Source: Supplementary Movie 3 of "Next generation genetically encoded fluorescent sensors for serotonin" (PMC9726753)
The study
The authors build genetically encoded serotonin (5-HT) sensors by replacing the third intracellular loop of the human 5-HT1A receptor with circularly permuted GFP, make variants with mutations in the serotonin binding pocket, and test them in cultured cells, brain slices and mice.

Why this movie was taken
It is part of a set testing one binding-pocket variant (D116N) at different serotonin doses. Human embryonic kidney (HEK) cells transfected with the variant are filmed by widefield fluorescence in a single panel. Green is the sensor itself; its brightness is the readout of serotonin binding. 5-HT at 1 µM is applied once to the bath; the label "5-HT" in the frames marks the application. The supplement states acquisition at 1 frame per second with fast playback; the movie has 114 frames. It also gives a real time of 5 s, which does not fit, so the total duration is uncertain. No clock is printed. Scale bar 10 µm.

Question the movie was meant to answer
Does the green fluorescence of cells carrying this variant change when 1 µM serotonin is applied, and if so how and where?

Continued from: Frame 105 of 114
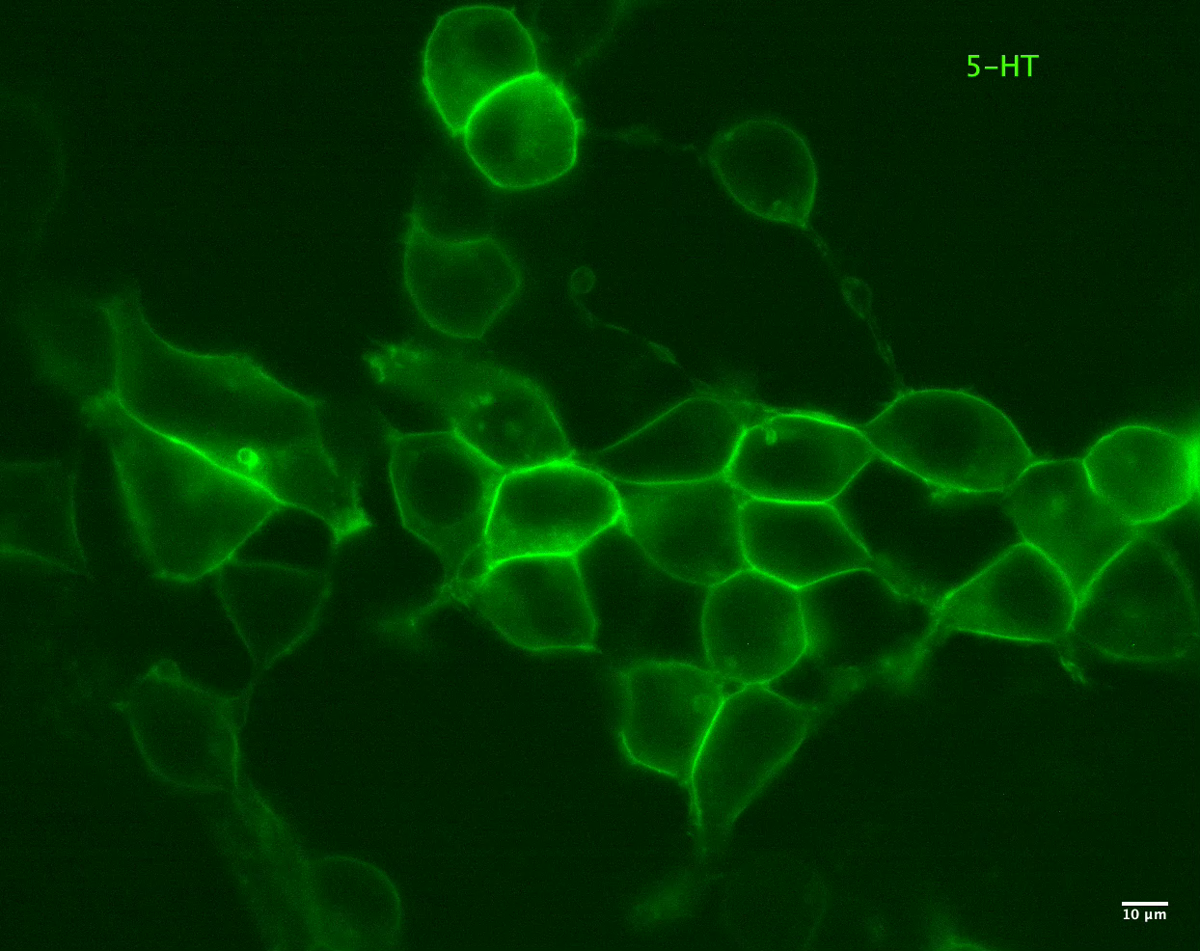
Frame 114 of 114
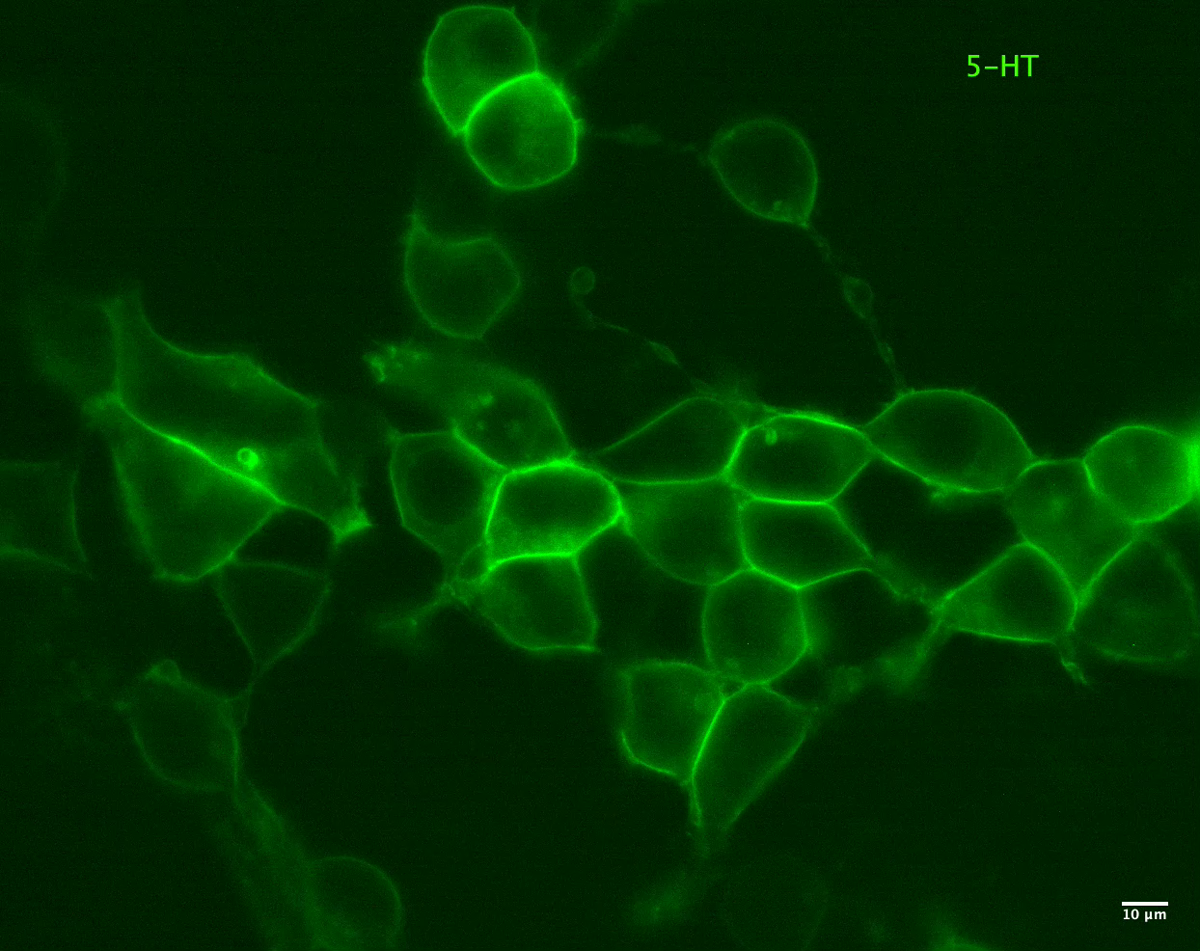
The D116N sensor ends the movie in its resting state, 74 frames after serotonin was added. Its membranes are about 15% dimmer than at the start, but this loss began before serotonin, slowed rather than quickened afterwards, and affected interiors nearly as much as membranes. Bleaching explains it better than binding. The bright ring beside the contact of the two spread cells, probably a vesicle or membrane fold, persists. No new sensor-filled spots accumulate, although a minute or so is short for internalisation: a related receptor in HEK cells showed it within 15 minutes of agonist (PMC551613).

The answer to the movie's question is therefore that 1 µM serotonin produces no detectable step or acceleration, either across the cells or at any particular site. The simplest molecular account is that most altered pockets stay empty because the amine has lost its charged partner. In companion recordings the same variant loses about half its signal at 200 µM and about two thirds at 1600 µM. With simple binding, those values would predict roughly 1% dimming at 1 µM, which the fade could hide. Such low affinity is useful: the sensor ignores modest serotonin levels and reports only large, concentrated release.

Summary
The HEK cells carry a 5-HT1A receptor whose third intracellular loop is replaced by circularly permuted GFP. Serotonin binding from outside should shift the helices and change the GFP's brightness; the parent sensor dims. D116N removes the negative charge that normally pairs with serotonin's amine.

Before application (frames 1 to 39), the unliganded sensor already glowed at the plasma membrane, in cell contacts and along thin processes, with some signal inside. Its brightness fell slowly from the first frames. Serotonin (1 µM) was marked at frame 40, roughly 40 s if the stated 1 frame per second is right. From there to frame 114, the slow fade continued in all cells without a step or acceleration, and no internalisation was apparent. Over the whole movie membranes lost about 15%, most simply by photobleaching, with interiors losing nearly as much. Some cell edges also shifted slowly, beginning before serotonin. The likeliest account is that most altered pockets stayed empty at this dose, leaving the GFP in its resting state.

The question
Fluorescence does decrease, as the supplement says, but the decrease is not tied to 1 µM serotonin. It amounts to about 5% over 30 frames before the label, about 4% over the 30 frames after it and about 3% over the next 30, in strongly and weakly expressing cells alike. A change of more than about 1% locked to the application can be excluded. A smaller one cannot, and nor can a slow response that happens to imitate the fade; a recording without serotonin would be needed. In a companion recording of the same variant, 200 µM serotonin halved the membrane signal within about 20 frames, and 1600 µM removed about two thirds. D116N therefore still binds serotonin and couples to the GFP, but weakly. Those recordings show that serotonin normally reaches the cells quickly, but do not prove that it reached these cells.

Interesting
1. A thin process joining two cells carries hollow swellings outlined by sensor, and they persist throughout. It could be a tunnelling nanotube, a retraction fibre or a remnant of cell division. I am sure of the beads but not of the identity. Actin and tubulin labels, with a test for dye transfer between the cells, would distinguish these.

2. The rounded cell at the cluster's edge slowly flattens along its free side, which moves inward by about 1.3 µm over the movie, starting before serotonin. It may be respreading after division or being pulled by neighbours; focus drift could contribute. I am moderately sure the shape changes. Z-stacks with a DNA label, and a myosin inhibitor, would test this.

3. A bright ring beside the contact of the two spread cells lasts all movie. It could be a large sensor-coated endosome or a membrane fold still open to the bath. I am sure it persists, but not of its nature. Confocal sections, an endosome marker and an extracellular dye or pH change would tell whether it is sealed, and so hidden from bath serotonin.

